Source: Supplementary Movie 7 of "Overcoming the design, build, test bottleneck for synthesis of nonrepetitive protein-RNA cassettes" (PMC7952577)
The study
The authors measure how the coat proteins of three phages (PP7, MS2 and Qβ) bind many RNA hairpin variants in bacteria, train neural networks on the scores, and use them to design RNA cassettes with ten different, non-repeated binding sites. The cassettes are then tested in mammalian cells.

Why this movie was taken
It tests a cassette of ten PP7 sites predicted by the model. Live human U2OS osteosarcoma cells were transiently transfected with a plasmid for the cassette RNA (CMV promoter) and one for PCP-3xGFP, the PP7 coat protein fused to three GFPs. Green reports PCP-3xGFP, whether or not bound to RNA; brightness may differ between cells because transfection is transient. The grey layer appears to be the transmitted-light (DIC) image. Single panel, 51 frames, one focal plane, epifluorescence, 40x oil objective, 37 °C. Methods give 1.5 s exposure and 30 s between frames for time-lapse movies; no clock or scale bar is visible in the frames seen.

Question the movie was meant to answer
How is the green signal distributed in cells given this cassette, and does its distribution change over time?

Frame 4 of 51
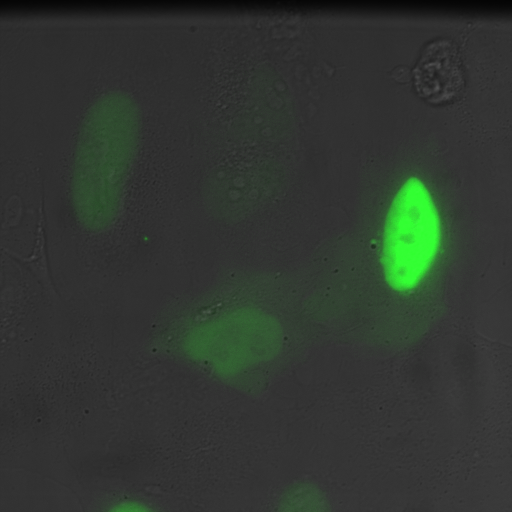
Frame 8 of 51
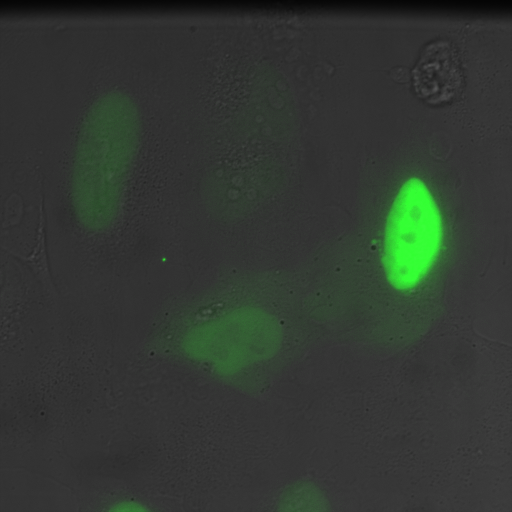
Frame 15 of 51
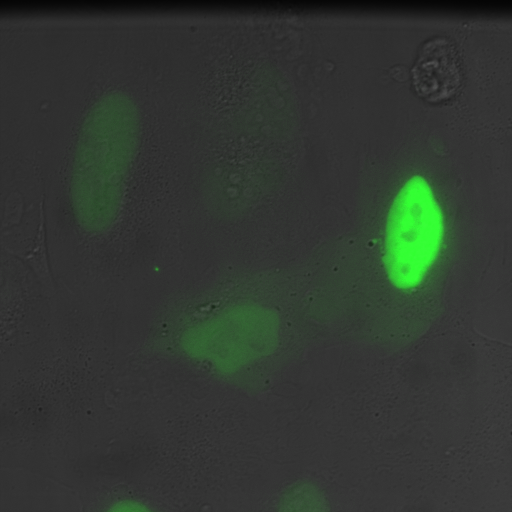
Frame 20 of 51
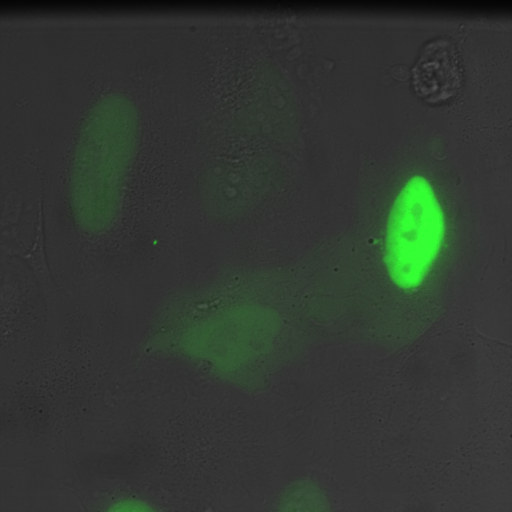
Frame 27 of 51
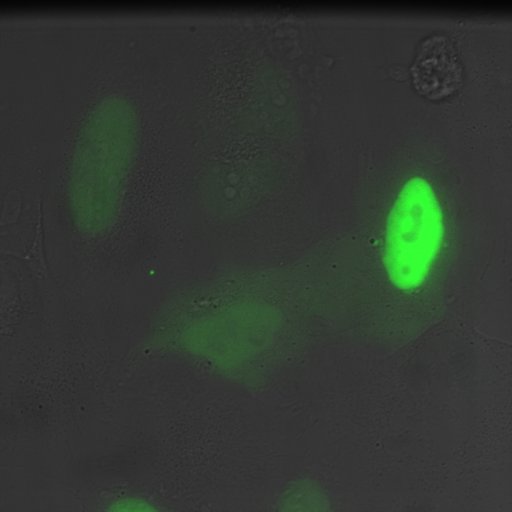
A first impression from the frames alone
Abrupt one-ended escape of nuclear PCP-3xGFP, probably an interphase nuclear envelope rupture. Frames: the central nucleus dims while its own cytoplasm brightens. According to the notes this begins at the tail-side end and is complete within about 90 s, while neighbouring nuclei stay constant. Established knowledge: loss of a nuclear reporter into the cytoplasm is a usual sign of rupture. Inference: bleaching, focus change and pore export all fit poorly. The background does not anticipate this event, and it means a coat-protein reporter can report barrier failure as well as RNA binding.

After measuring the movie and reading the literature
A nucleus suddenly leaks from one end
In one of six nuclei in view, green protein held in the nucleus suddenly spilled into the cell body, starting at one pointed end, which is what a small tear in the nuclear wrapping would look like, although no tear itself was seen.

No marker of rupture (BAF, cGAS, lamin or a second nuclear reporter) exists for this movie, and no gap is seen in DIC. What follows is one event, in 1 of 6 measured nuclei.

The central cell keeps most of its PCP-3xGFP in the nucleus for 17 frames, about three times brighter than the cytoplasm around it. Between frames 17 and 20 the nucleus dims by about 16%, while the cytoplasm of the same cell brightens. The five other nuclei change by -3.4% to +1.7%, although one is near saturation and one is cut by the image edge. About 79% of the nuclear loss reappears outside, and the cell total falls 2%; the missing part is unexplained.

The order of events is the strongest evidence. In frame 18 the pointed west end, and less so the centre, is depleted while the east end is nearly unchanged, and the clear cytoplasmic gain lies just beyond the west end. One frame later the whole nucleus has dimmed, and the cytoplasm on the far side rises last. This is what escape through a local opening predicts. Bleaching, flicker or focus cannot give opposite changes within one cell. The nuclear edge barely moved at the step, and the nucleoli and outline persist, which argues against mitosis. Whole-nucleus export should not start at one pole, though a local failure of pores cannot be excluded.

I therefore confirm the observation and support, at about 87%, a local breach of the nuclear envelope. Some measurements are less tidy: the south cytoplasm barely gains, and the cytoplasm was creeping up before the event. The ratio falls from 3.0 to 2.06, rises to 2.25 and is 2.11 at the end, so resealing is not shown. The cause is untested, and 'tail-side' is retrospective.

Five other movies were opened; only Movie 4 has a comparable nucleus, and it does not leak. An automatic screen missed the known event, so it says nothing.

The source paper uses the movie only for mobile foci. Text, Methods, Figs 5-6, supplement legends and the review passages searched do not mention a leak. Supplementary Fig. 9 itself could not be displayed.

Spontaneous ruptures with the same signature are well described using NLS reporters (PMC4962089; PMC8657813), and curved nuclear poles are favoured sites (PMC8928808). Only the leaking reporter, a phage coat protein, is new to what I found. It is a clean, incidental case of known biology.

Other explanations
1. Local loss of pore selectivity or regulated export through pores, about 6%: whole-nucleus export should not start at one pole with a neighbouring plume, but a local pore failure cannot be told from a hole here. PCP-3xGFP is probably too large for fast passive exit (inference).
2. Mitotic breakdown, about 2%: nucleoli and nuclear edge persist and no rounding follows in the remaining frames.
3. Nuclear movement or flattening, about 2%: west tip x=181 to 182 and area 4532 to 4522 at the step, with a sharp kymograph step. Against me, area is mask-dependent afterwards (+3% in a check, -5% by frame 23), and movement dominates fixed regions after frame 35.
4. Bleaching, flicker, focus or display scaling, about 1%: opposite changes within one cell while neighbours stay.
5. Early cell death, about 2%: the cell keeps moving without blebbing, but no viability marker exists.

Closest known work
Nearest opened: PMC4962089: spontaneous ruptures followed with mCherry-NLS; nuclear signal falls, cytoplasm rises, slow recovery; human LMNA-wild-type HT cells also rupture at 5-10%. Same signature; differs in cell type, dedicated NLS reporter and an H2B reference. Its detection threshold is a >20% nuclear NLS fall; the 16% here would be a mild event by that rule.
PMC8657813 (opened): HT1080 cells, mCherry-NLS leak and BROX/ESCRT repair. Same readout; has the repair markers missing here.
PMC8928808 (opened): lamin-B dilution and rupture favoured at high-curvature poles, U2OS included. Fits the site; does not show this event.
PMC3342953 (Vargas 2012, transient interphase rupture in human cancer cells): could not be opened; seen as a citation in PMC8750110 (opened). Its cell types are recalled only, not checked.
Two searches on coat-protein reporters and rupture found none; they match titles and abstracts only. What is left as new: only the identity of the leaking reporter.

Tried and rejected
Otsu masks made the nucleus seem to grow from 5,000 to 6,800 px after the event: threshold artefact, replaced by half-maximum masks. The cross-movie step screen was dominated by movement and rescaling and missed the known event; not used. East nuclear signal above baseline by frame 51 is movement into the fixed region. Repair was considered and not claimed.

